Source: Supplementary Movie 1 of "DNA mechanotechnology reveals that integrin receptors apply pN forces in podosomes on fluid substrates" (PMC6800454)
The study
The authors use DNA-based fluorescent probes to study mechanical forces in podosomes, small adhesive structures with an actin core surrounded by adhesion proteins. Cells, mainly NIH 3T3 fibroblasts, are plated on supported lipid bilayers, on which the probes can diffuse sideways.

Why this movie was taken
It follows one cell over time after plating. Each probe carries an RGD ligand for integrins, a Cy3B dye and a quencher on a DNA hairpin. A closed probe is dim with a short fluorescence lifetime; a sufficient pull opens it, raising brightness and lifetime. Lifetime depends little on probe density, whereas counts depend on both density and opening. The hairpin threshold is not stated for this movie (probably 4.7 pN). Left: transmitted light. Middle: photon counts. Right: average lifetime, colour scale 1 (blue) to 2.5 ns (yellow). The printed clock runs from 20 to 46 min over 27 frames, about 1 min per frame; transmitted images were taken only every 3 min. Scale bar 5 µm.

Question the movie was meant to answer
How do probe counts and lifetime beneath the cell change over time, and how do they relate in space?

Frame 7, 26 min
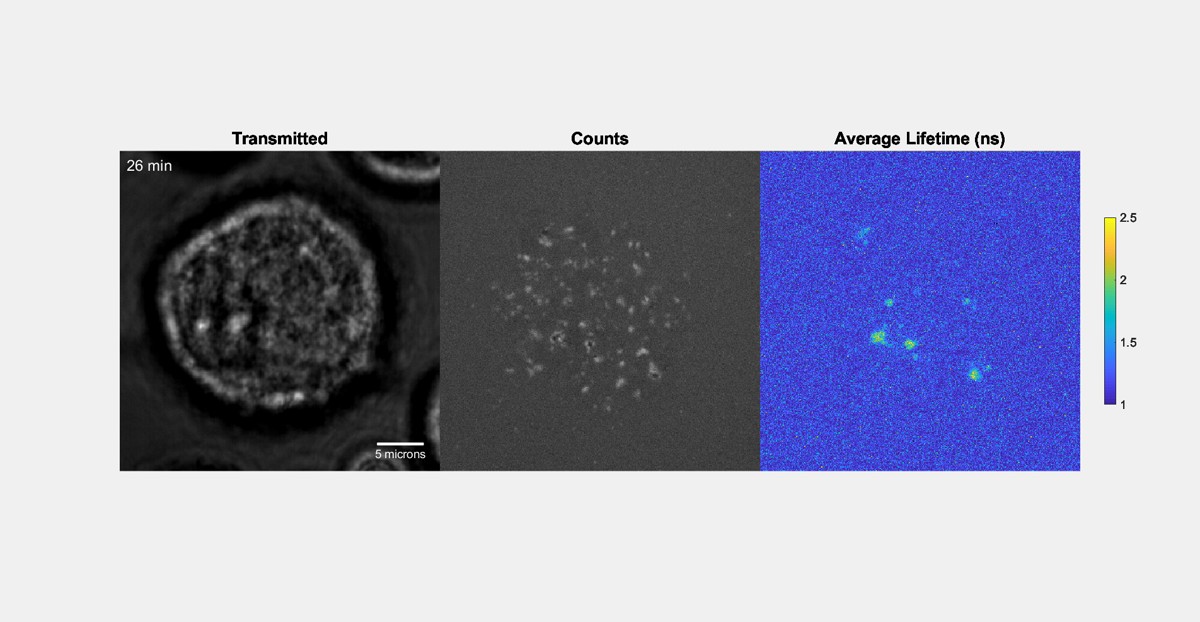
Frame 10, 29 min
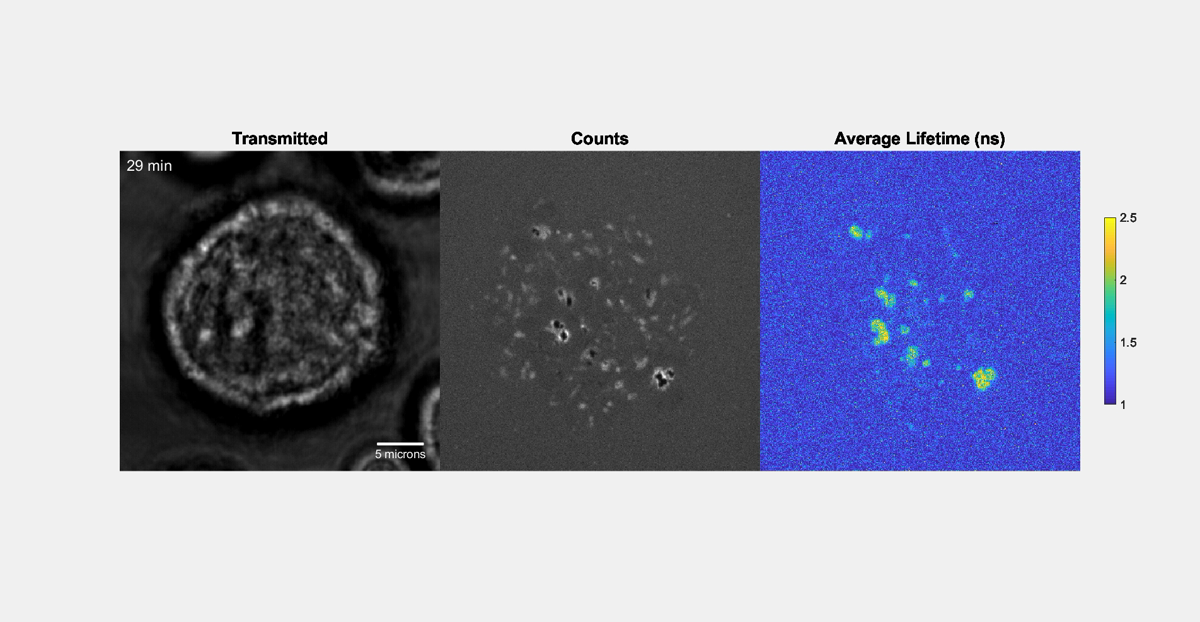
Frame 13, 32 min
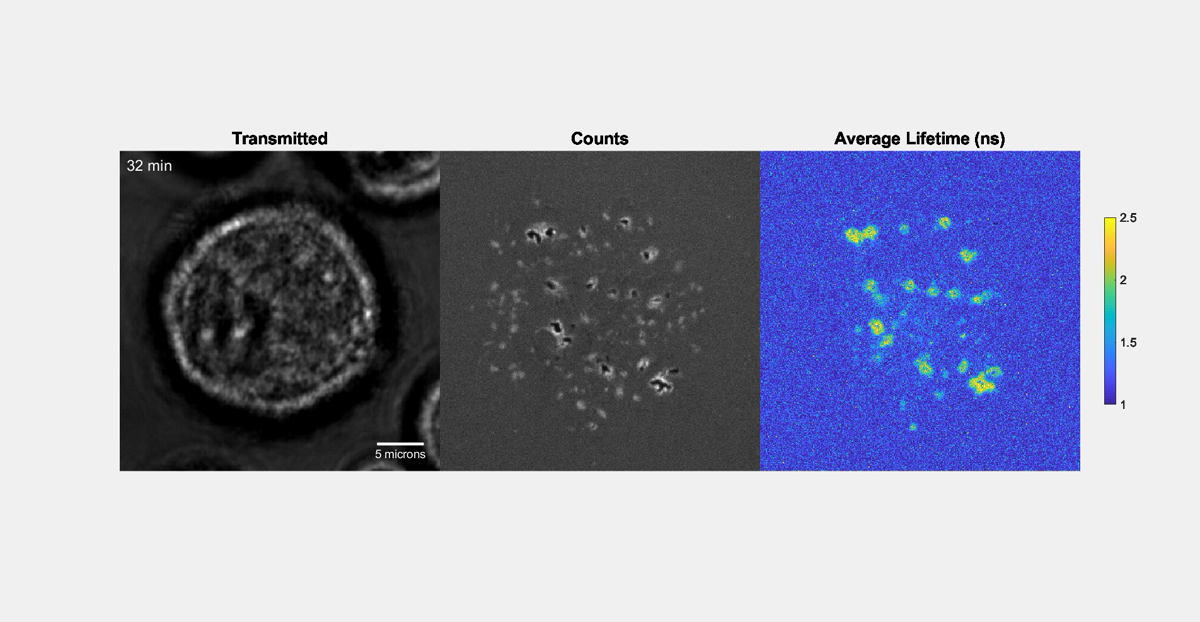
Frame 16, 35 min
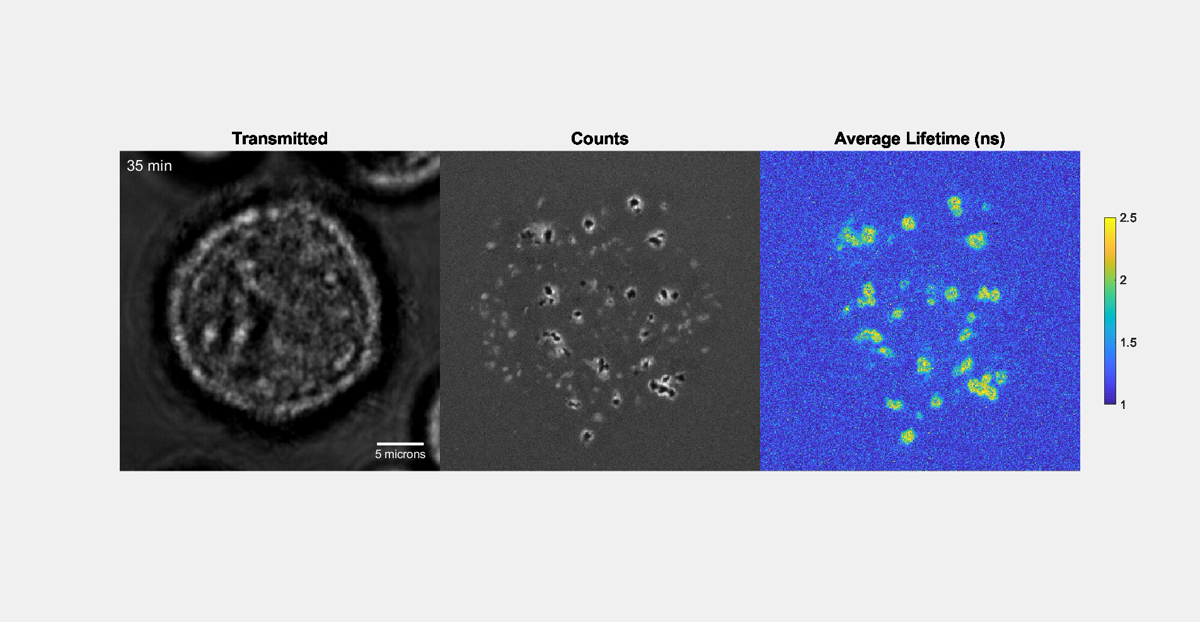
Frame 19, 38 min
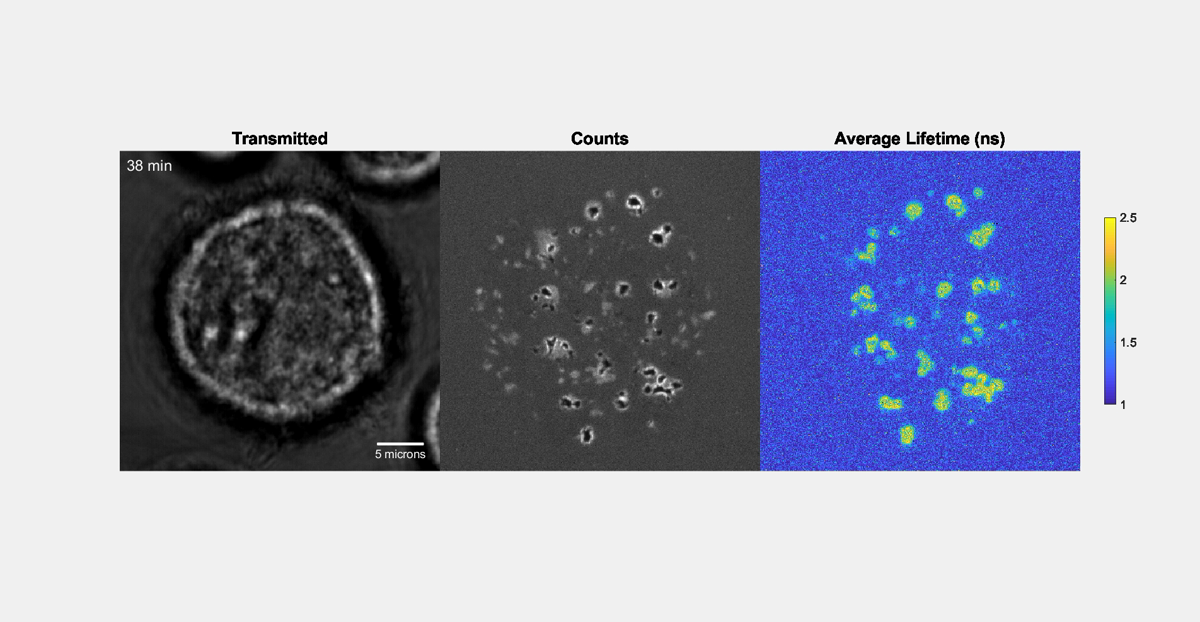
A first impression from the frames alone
Strong opening coincides with local probe depletion, not with probe accumulation. Frames: from 26 min the longest lifetimes, about 2 ns or more, sit on sites whose centres are darker than the surrounding bilayer, while equally bright solid clusters stay near 1.2 ns. Background: opening raises brightness, so low counts with long lifetime mean few probes, many of them open. Inference: the core either excludes ligand sterically, or removes it by uptake or by pulling it out of the bilayer. In intensity alone these sites would be misread as low tension. Blur of ring light into the photon-poor centre could account for part of the long lifetime there.

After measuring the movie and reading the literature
Probes open around dark podosome cores
In one cell, force probes open at ring-shaped adhesions whose centres have lost most of their probes; most of the opened area is not dark, the long-lived signal in the dark centre may largely be spill-over from the ring, and the paper already reports the pattern.

A fibroblast on a fluid bilayer first gathers RGD probes into bright clusters, then builds podosomes: an actin core with an integrin ring. The first reader noted that long lifetimes, meaning opened probes, go with dark centres while equally bright clusters stay short-lived.

What counts against that wording comes first. Only 1-9% of long-lifetime pixels are darker than bilayer. Long lifetime appears at 23-25 min, before a dark core is detectable, and precedes the first dark frame in 15 of 15 isolated entries, at most 14 independent. So opening and depletion are neighbours in one structure, and opening starts without measurable depletion.

The contrast with clusters is real in this one cell. At matched brightness, pixels beside cores read 1.70-1.78 ns and remote clusters 1.11-1.16 ns at 26-32 min. All 40 core tracks have a long-lived core and 39 of 40 a long-lived ring. Calibrated, rims are about 10% open at 1.1-1.3 times bilayer density, clusters almost closed at 1.45-1.73 times. Opening does not follow accumulation. Inferred density is about 0.21 in core centres.

What lights the dark centre is not settled here. A model with an empty core matches the data if blur sigma is about 0.2 µm, but the narrowest puncta suggest static blur near 0.15 µm, where a core with some open probes fits better. Core lifetime is slightly above ring in 27 of 40 tracks. Movement during the one-minute exposure, unequal core sizes and a small density effect could account for this. I favour spill-over at 0.65, lowered from 0.8; the missing tests are a measured PSF, raw photons and super-resolution tension imaging.

Exclusion by the actin core is the best-supported cause of depletion, but the support is from the paper's other cells: actin anti-localises with RGD, lipid dyes are nearly constant, linear and ligand-free probes deplete without lifetime gain. RGD uptake occurs at podosome rings elsewhere (PMC7070051), yet that paper too links core depletion to close contact. Uptake was not tested here.

None of this is new. The source paper maps open fraction and density separately, says clusters lack lifetime change and tension precedes or accompanies depletion, shows this cell, and explains apparent core tension by diffraction, movement and few photons; a reviewer raised the same paradox. The other two movies repeat dark cores without a lifetime channel.

Verdict: observation and interpretation each partly right, already in the paper.

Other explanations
1. Some open probes really inside the core. For: fits at sigma 0.10-0.15 µm prefer residual core intensity 0.24-0.35 at 1.91-1.95 ns; puncta suggest such narrow static blur; small core excess in 27 of 40 tracks. Against: size averaging and movement raise the centre in the same way; the authors treat these pixels as unreliable; static-quenched probes show ring-only signal. About 25%.

2. Endocytosis or pulling probes out of the bilayer. For: RGD uptake at podosome rings is published (PMC7070051). Against as cause of the dark core: free probes diffuse at 1.41 µm2/s and should refill a sub-micron core in about a second unless excluded (inference); that paper ties core depletion to close contact. Sole cause about 3%; side process untested.

3. Hole in the bilayer. Against: FITC-DHPE -4.6%, Bodipy +1.8%, DiD +1.1% under podosomes, in other cells. Under 2%.

4. Low-photon bias alone. Against: linear and ligand-free probes deplete without lifetime change; bright rims are long-lived too. Sole cause under 3%; contributes in the centre.

5. Low density lengthens lifetime. Supp. Fig. 8 shows no significant change in closed probes and about 0.1 ns across a four-fold density range at 10-20% open. Too small to make 1.13 into 1.95 ns; could add to the core excess. As main cause under 2%.

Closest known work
PMC6800454 (source, opened): same cell, observation, interpretation and caveat. Left over: brightness-matched values, per-track counts and a rough blur model; these are checks, not a new finding.

PMC7070051 (opened by passages): podosomes of REF52 fibroblasts on RGD-membrane; core RGD below bilayer background, bilayer intact, attributed to close protrusive contact; RGD and integrin-beta3 internalised at the ring. Differs: no tension or lifetime readout in the passages read.

PMC4846324 (abstract only): endocytic adaptors at integrin-beta3 clusters without traction; bears only on the uptake rival.

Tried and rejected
- First decode used wrong panel rows; redone.
- A heavily smoothed core detector missed the first cores at 26-27 min; lighter smoothing found them.
- Blur model at five widths: empty core adequate at 0.18-0.22 µm, worse at 0.10-0.15. Then the puncta widths favoured the narrower blur for static structures, so I lowered my confidence in blur.
- A closed-probe core fitted with almost no intensity (0.01-0.04) and little gain over empty.
- "Core and ring lifetimes are equal" (my first report) was narrowed: equal in pooled detections, slightly higher in core by track (27 of 40).
- Timing entries: 40 of 40 tracks had prior long lifetime, but most had a neighbouring podosome, so only the 15 isolated entries (one duplicate) are used.
- TGT movies cannot test lifetime. Display saturates at 2.5 ns and the video is compressed.

